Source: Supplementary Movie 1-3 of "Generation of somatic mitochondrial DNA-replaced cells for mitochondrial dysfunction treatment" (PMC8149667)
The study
The authors lower the mitochondrial DNA of cultured human fibroblasts with a mitochondria-targeted endonuclease (XbaIR), giving cells called ρ(-), then incubate them with mitochondria isolated from another human cell line (EPC100). They test what happens to the cells and to the donor mitochondria.

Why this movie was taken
It is part of following the fate of donor mitochondrial protein components. The host is a ρ(-) normal human dermal fibroblast whose own mitochondria carry EGFP (green). Donor mitochondria isolated from EPC100 cells carry DsRed2 (red). The four movies show four independent host cells; this is a single two-colour view, 33 frames, by high-resolution live microscopy (the methods name a Nikon N-SIM S system). Frame interval, time after adding the donor mitochondria and scale are not given for this file.

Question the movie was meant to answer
Where are the donor mitochondria relative to the host cell's mitochondria over time, and how, if at all, do the two interact?

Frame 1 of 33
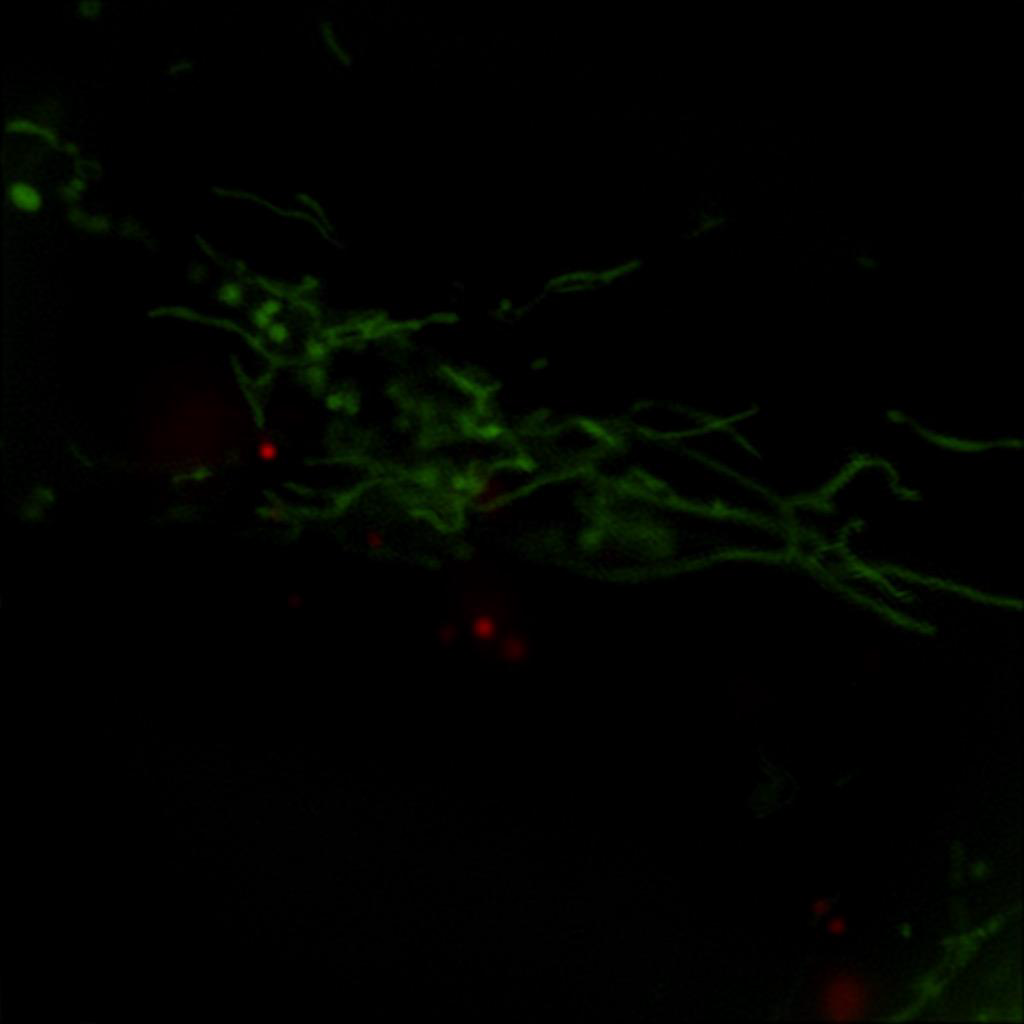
The host is a dermal fibroblast whose mitochondrial DNA has been reduced, so it probably makes fewer mitochondrially encoded respiratory-chain subunits. In fibroblasts, mitochondria generally travel along microtubules and keep remodelling by fusion (mitofusins, OPA1) and fission (DRP1). Those processes would let donor mitochondria share protein with the host, provided they reach the cytosol with working outer membranes. In other cells isolated mitochondria enter by macropinocytosis [PMC4190914], so a vesicle membrane would first stand between the two; in cardiac cells most later fuse with the host network and some are degraded [PMC5727261]. The movie asks which kind of encounter occurs.

The host's EGFP-labelled mitochondria still form long, branched tubules reaching along the cell's processes from a dense central mass, so mtDNA loss has not abolished the network. Rounded EGFP bodies cluster at one end of it, possibly swollen or fragmented mitochondria. The sharp DsRed2-labelled donors are few, compact and round, as isolated mitochondria usually are. Most lie apart from the network, but one bright donor sits just beyond a host tubule tip, a fainter one lies within the central mass, and a dim one overlaps the end of a host tubule below the bright one. A diffuse DsRed2 haze inside the central mass is too blurred to call a donor. Overlap in one plane could be fusion, contact or a difference in depth, and cannot show whether a donor is inside the cell.

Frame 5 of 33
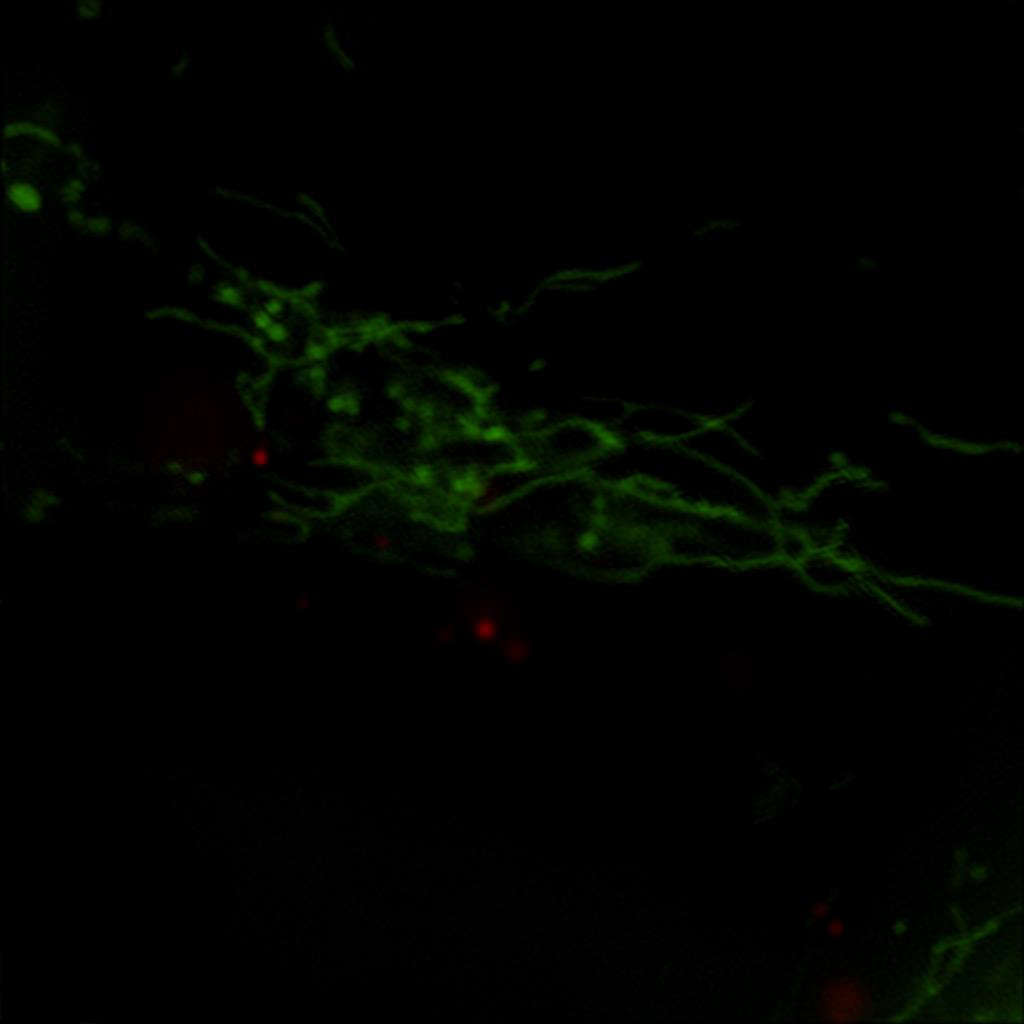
The host's mitochondrial network is actively remodelling while the donors stay largely passive. Where tubules converge at the base of the process, one bows outward until it outlines a loop with its neighbours. Nearby, a hooked branch straightens and gains a knob near its bend, and the tubule along the lower edge of the central mass kinks. Microtubule motors pulling on parts of anchored tubules probably cause this bending. Tubules that touch or cross look the same as fused ones here, and in live structured-illumination imaging of another cell line, motion during acquisition made one tubule look branched [PMC11621023], so short side knobs deserve caution. Still, the ρ(-) host evidently keeps its mitochondria mobile, perhaps on glycolytic ATP.

The bright DsRed2 donor shifts by less than its own diameter, and a gap still separates it from the host tip; the tip remains a short rod, while the free arm behind it curls toward a small loop. It also dims by about a third, which could be bleaching or a focus change. The dim donor over the lower tubule end stays there, with EGFP and DsRed2 in the same place but no DsRed2 spreading along the tubule. That is overlap, not demonstrated exchange.

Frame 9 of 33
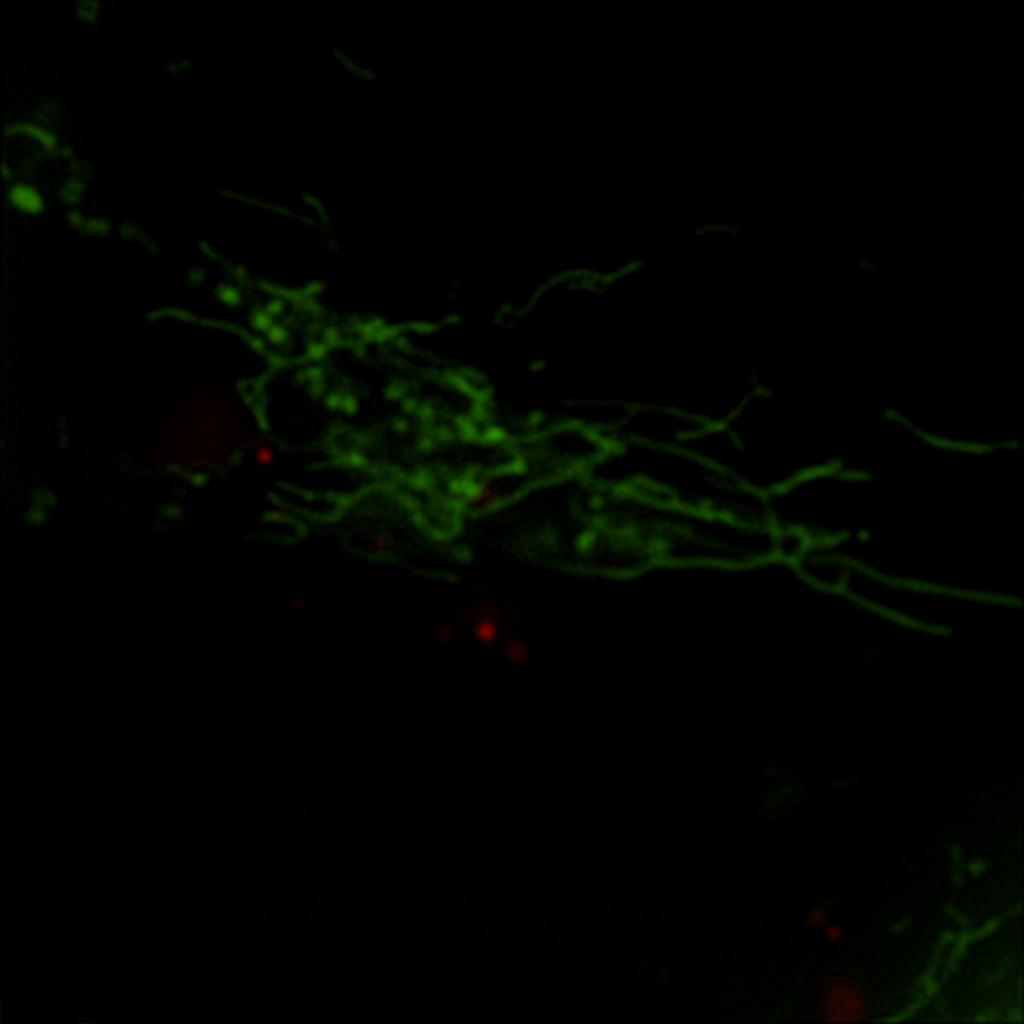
The host is now breaking or releasing contacts in its network as well as bending it. The loop at the base of the process persists at first, then opens by this frame: its two sides separate, a short side branch remains on the lower tubule, and that tubule's free end extends further along the process. Fission (DRP1) near a junction would explain this, but so would the release of tubules that were only touching. A neighbouring branch probably sheds its tip: its knobbed end is joined only by a faint link in the first frame, then stands as a separate round EGFP body while the branch pulls back. Tip fission fits, though a link too thin to see could remain. Closer to the central mass, one of two crossing tubules draws back the end that had overlapped its neighbour.

The bright DsRed2 donor and the nearby host tip shift together by about a third of the donor's width, hinting at a shared surrounding or tether, and faint EGFP strands now lie beside the donor. It stays round and distinct. The dim donor below still lies over its host tubule, and DsRed2 does not extend along that tubule, so no protein exchange is shown.

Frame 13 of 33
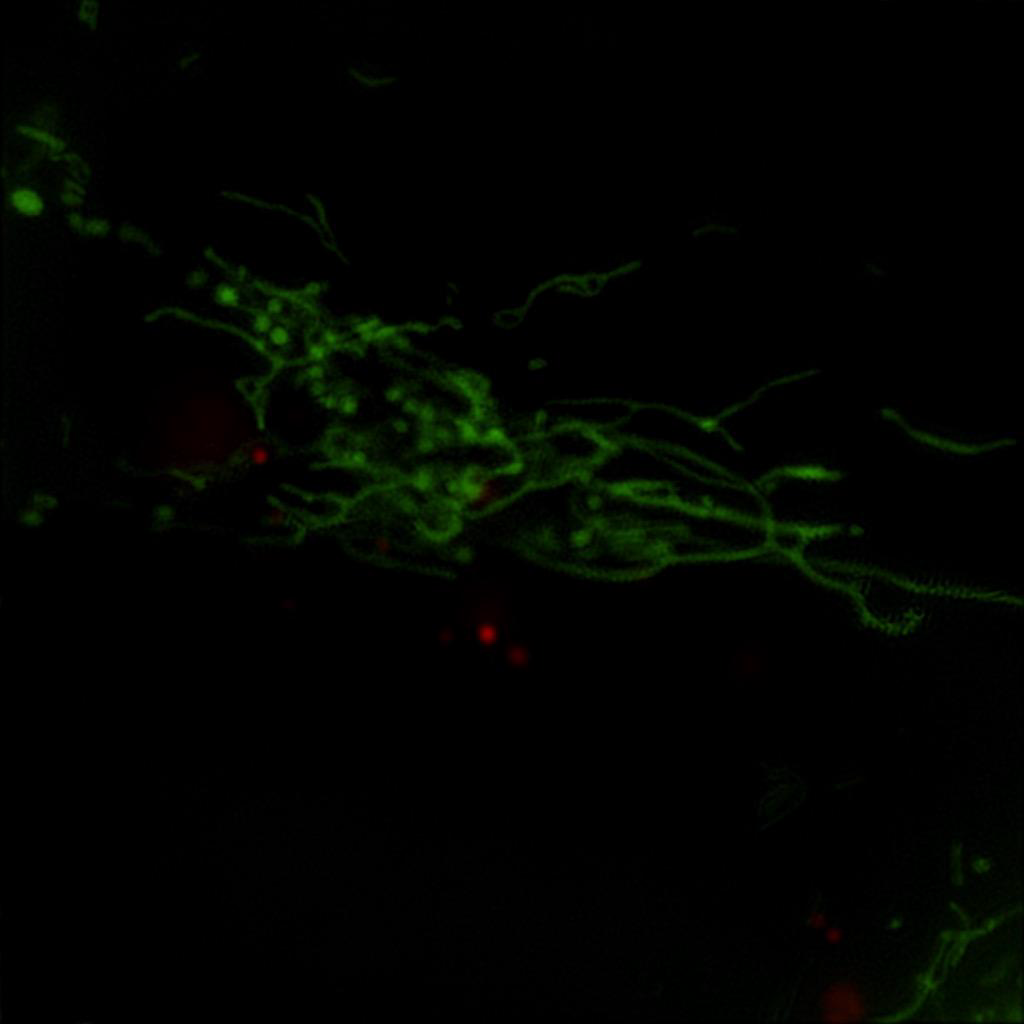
The host's tubules are now changing length as well as shape, probably as motors pull different ends along microtubules. On the forked tubule above the process, the outer arm lengthens into a thin tip while the backward-pointing arm shortens into a bright knot at the junction. That exchange of length suggests one mitochondrion sliding across the contact, though membrane redistribution within a true branch would look similar. The lower tubule in the process loses its side branch, reaches slightly farther, then kinks and curls back into a hook, as if its tip lost a microtubule attachment or was pulled backward. The small EGFP body shed beside it persists.

Two dim donors now give information. Along the lower edge of the network, a faint DsRed2 spot overlying the host tubule moves about one donor width toward the process from the second frame on, the first donor to travel. Below the bright donor, the host tubule folds and largely leaves the donor it had covered: EGFP there falls to less than half while the DsRed2 spot stays. Contact or overlap therefore explains that earlier coincidence better than fusion. The bright donor drifts slightly but remains separated from the host tip.

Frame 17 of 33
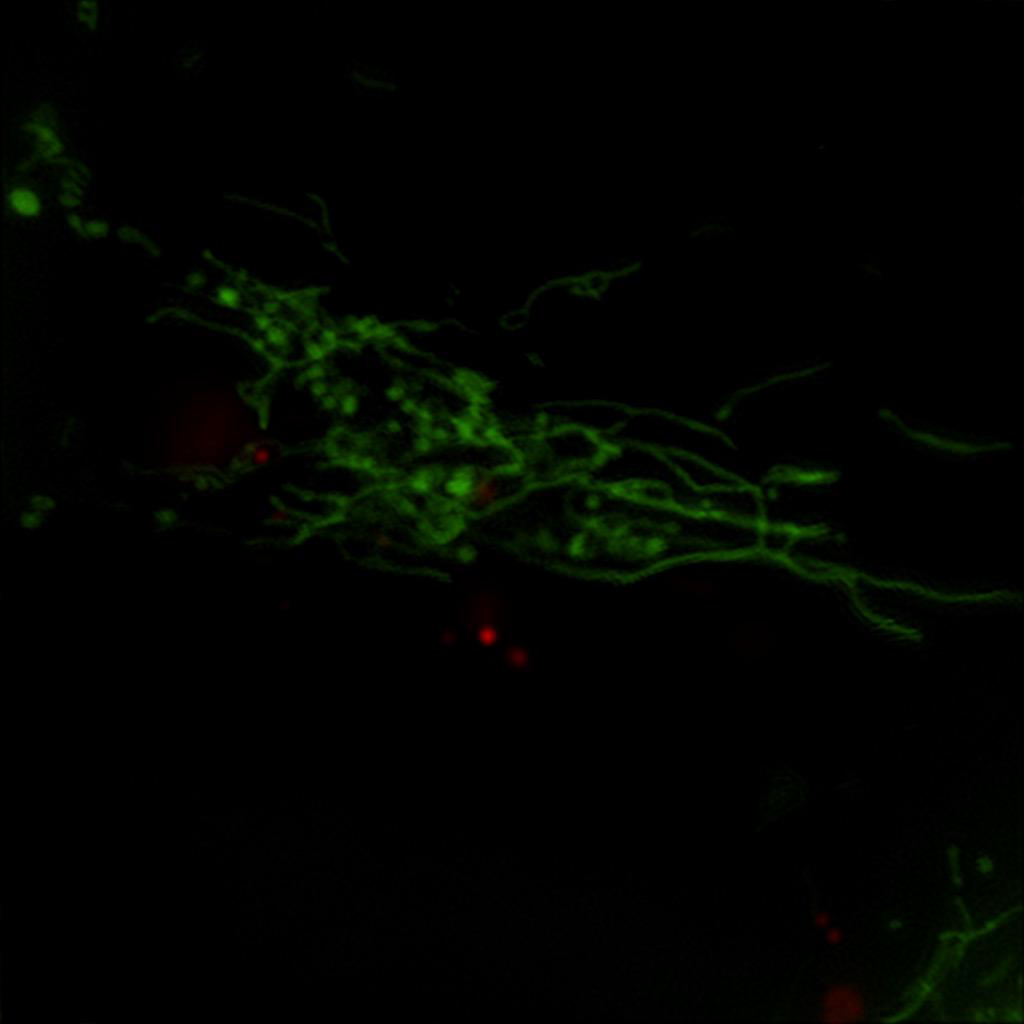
The host releases one mitochondrion from a contact while a donor leaves the edge of the network. On the forked tubule, the bright knot fades, then a gap opens and widens as the outer arm moves away with a rounded rear end. Because its backward arm had already shortened into the contact, this was probably a separate mitochondrion pulled off its neighbour; DRP1 fission at a true junction remains possible. Nearby, one of two parallel tubules peels away and kinks, its far end still meeting the cross-linking tubule. The hooked tip in the process uncurls and straightens, so the curl was reversible, not collapse.

The dim donor on the network's lower edge separates from the host tubule and runs on parallel to it, covering about four donor widths in this interval, most of it in one step that smears the spot. Transport in an endosome along a microtubule would fit, but so would drift outside the cell. The tubule it leaves keeps no detectable DsRed2, so their overlap passed on nothing visible. The donor below the bright one is now free of EGFP and stays compact beside the tubule ends.

A faint EGFP strand curves close around the bright donor, which is nearly still. Contact does not demonstrate fusion.

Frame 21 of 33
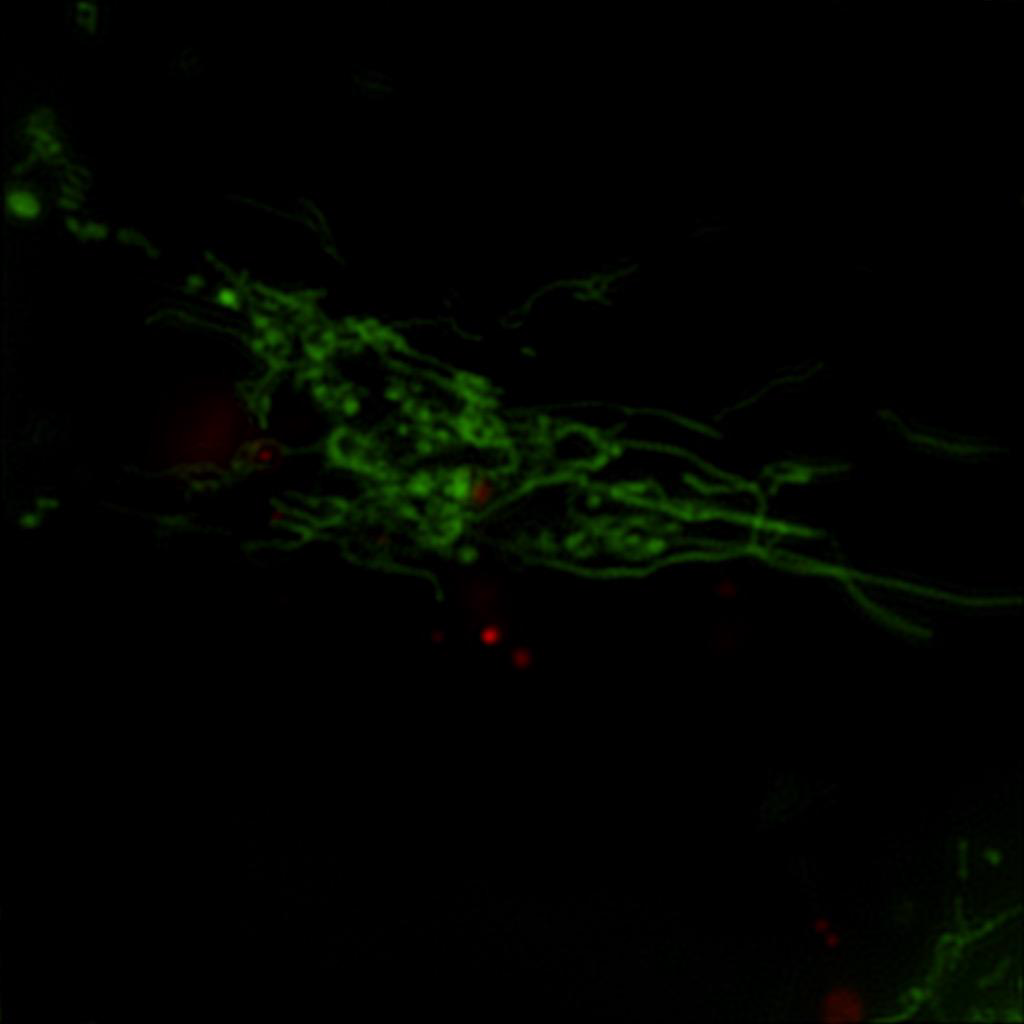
The host frees a second mitochondrion from a contact. The tubule that had peeled from its parallel neighbour loses its inner connection abruptly, and its free end then draws back steadily toward the cross-linking tubule, where the outer end still meets. Release of a taut mitochondrion anchored at one end would produce this recoil, but fission at a true branch could also begin it. The mitochondrion released earlier becomes thin and dim without travelling far, so a tilt out of focus is likelier than breakdown.

The donor that left the network's edge slows and stops near the process, about six donor widths from where it had overlain the tubule; it met a barrier, lost its motor or settled. In the central mass, the DsRed2 haze resolves into a discrete donor lying against a bright rounded EGFP body. It brightens in place, so it is coming into focus rather than arriving.

Beside the host tip, faint EGFP nearly rings the bright donor, whose DsRed2 dims while a faint DsRed2 halo widens around it. A halo like that is what a round donor gives as it leaves focus. The EGFP strand is meanwhile sharpening, so the two probably lie at different depths. Wrapping by a host mitochondrion is not shown.

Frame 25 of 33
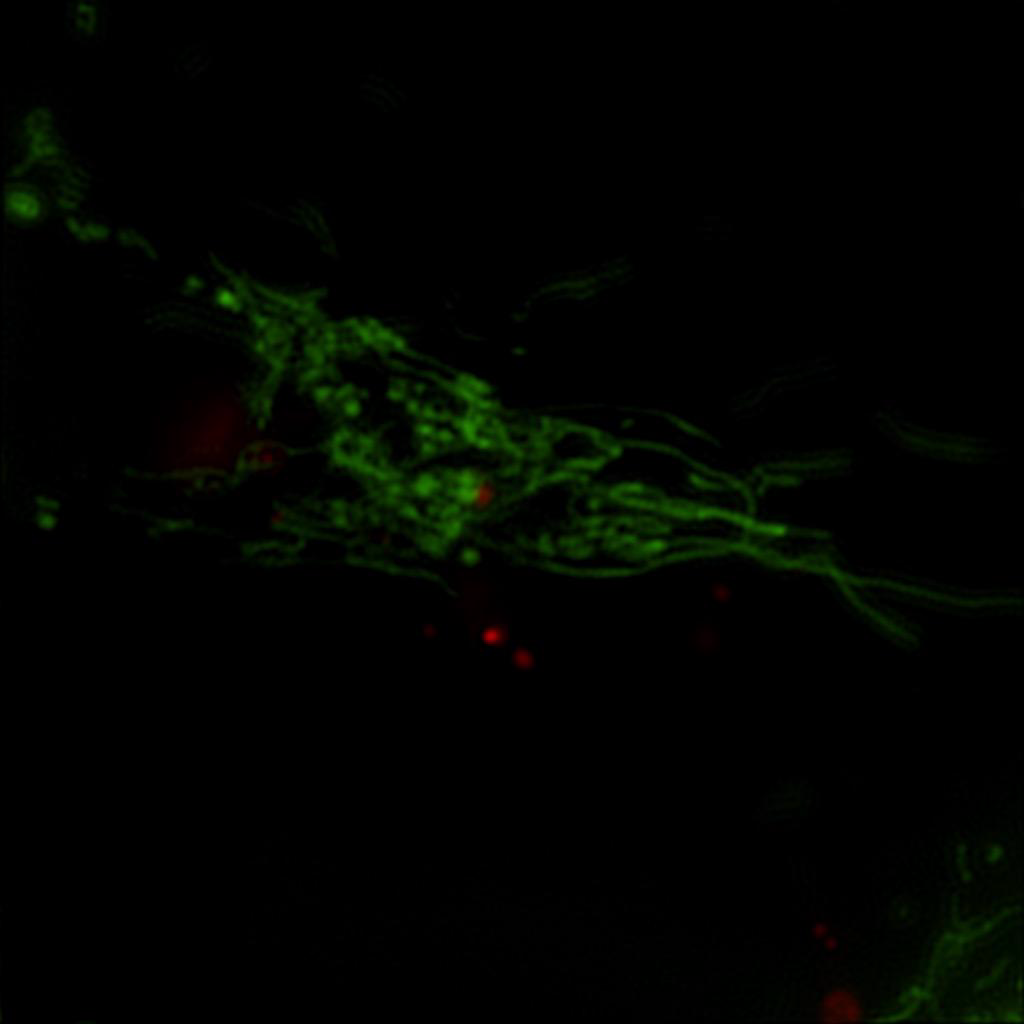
The host breaks another link between its mitochondria. The short slanting bridge between the thin outer tubule and its looped neighbour shrinks to a rod, parts at both ends by the second frame, and rounds into a small free EGFP body that persists. Two fission events, or a stretched bridge letting go at both ends, would make such a fragment; a tubule merely rising into focus would not round up from an existing bridge. By the cross-linking tubule, the recoiled mitochondrion shortens further into a stub against the arc, and a hooked end on the outer side comes to touch it. This could begin mitofusin-mediated fusion, but a touch or overlap would look identical. Along the lower edge of the central mass, the bent tip straightens partly, so its swing was probably not directed capture.

Thin peripheral mitochondria fade and acquire doubled edges together, a sign of changing focus. The same change explains the donors: the one by the host tip loses a third of its DsRed2 while the free donors hold or brighten and the one in the central mass sharpens. That central donor now abuts the rounded EGFP body with only a narrow rim of overlap. It keeps its own outline, so close apposition is clear and mixing is not.

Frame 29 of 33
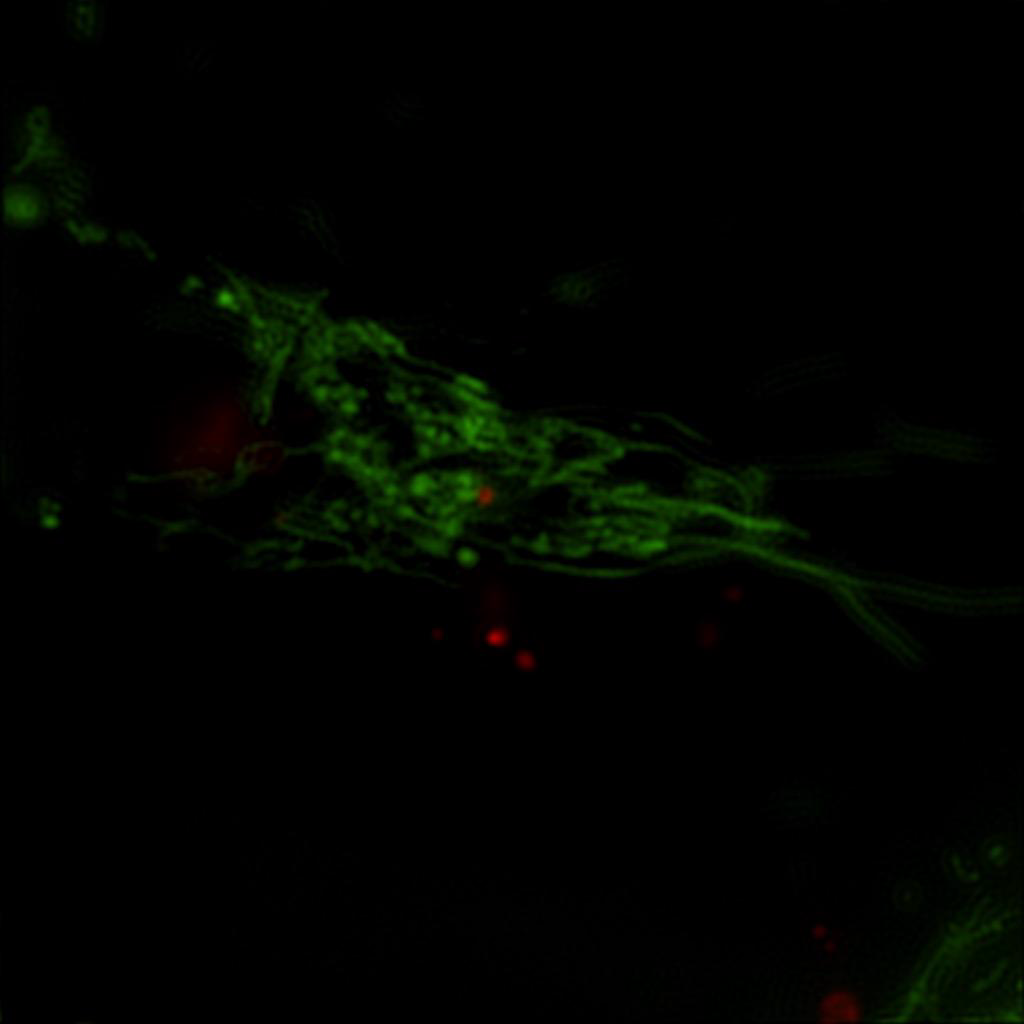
The host's mitochondria around the cross-linking tubule go out of focus rather than visibly reorganising. The short tubules on its outer side and the stub opposite swell into hazy patches from about the second frame, while the outer tubule, the long tubules in the process and those in the neighbouring cell blur or double together. Fusion, retraction and fission there can no longer be judged. The small EGFP fragment under the thin outer tubule persists as a separate body.

The donor by the host tip is now only a faint halo, while a hazy DsRed2 patch beside it and a dim donor below the network become clearer. These opposite changes favour a changing focal depth over degradation. The EGFP strand there remains well defined after the donor has blurred, so the two probably lie at different heights.

The donor in the central mass sharpens and brightens by about a third while staying against the rounded EGFP body. Its signal remains distinct from its neighbour's, showing proximity without detectable protein exchange. The donor below the host tip, which had been clear of EGFP, is again overlapped by thin host strands that come into view; depth alone could produce this. The donor that had travelled stays near the process.

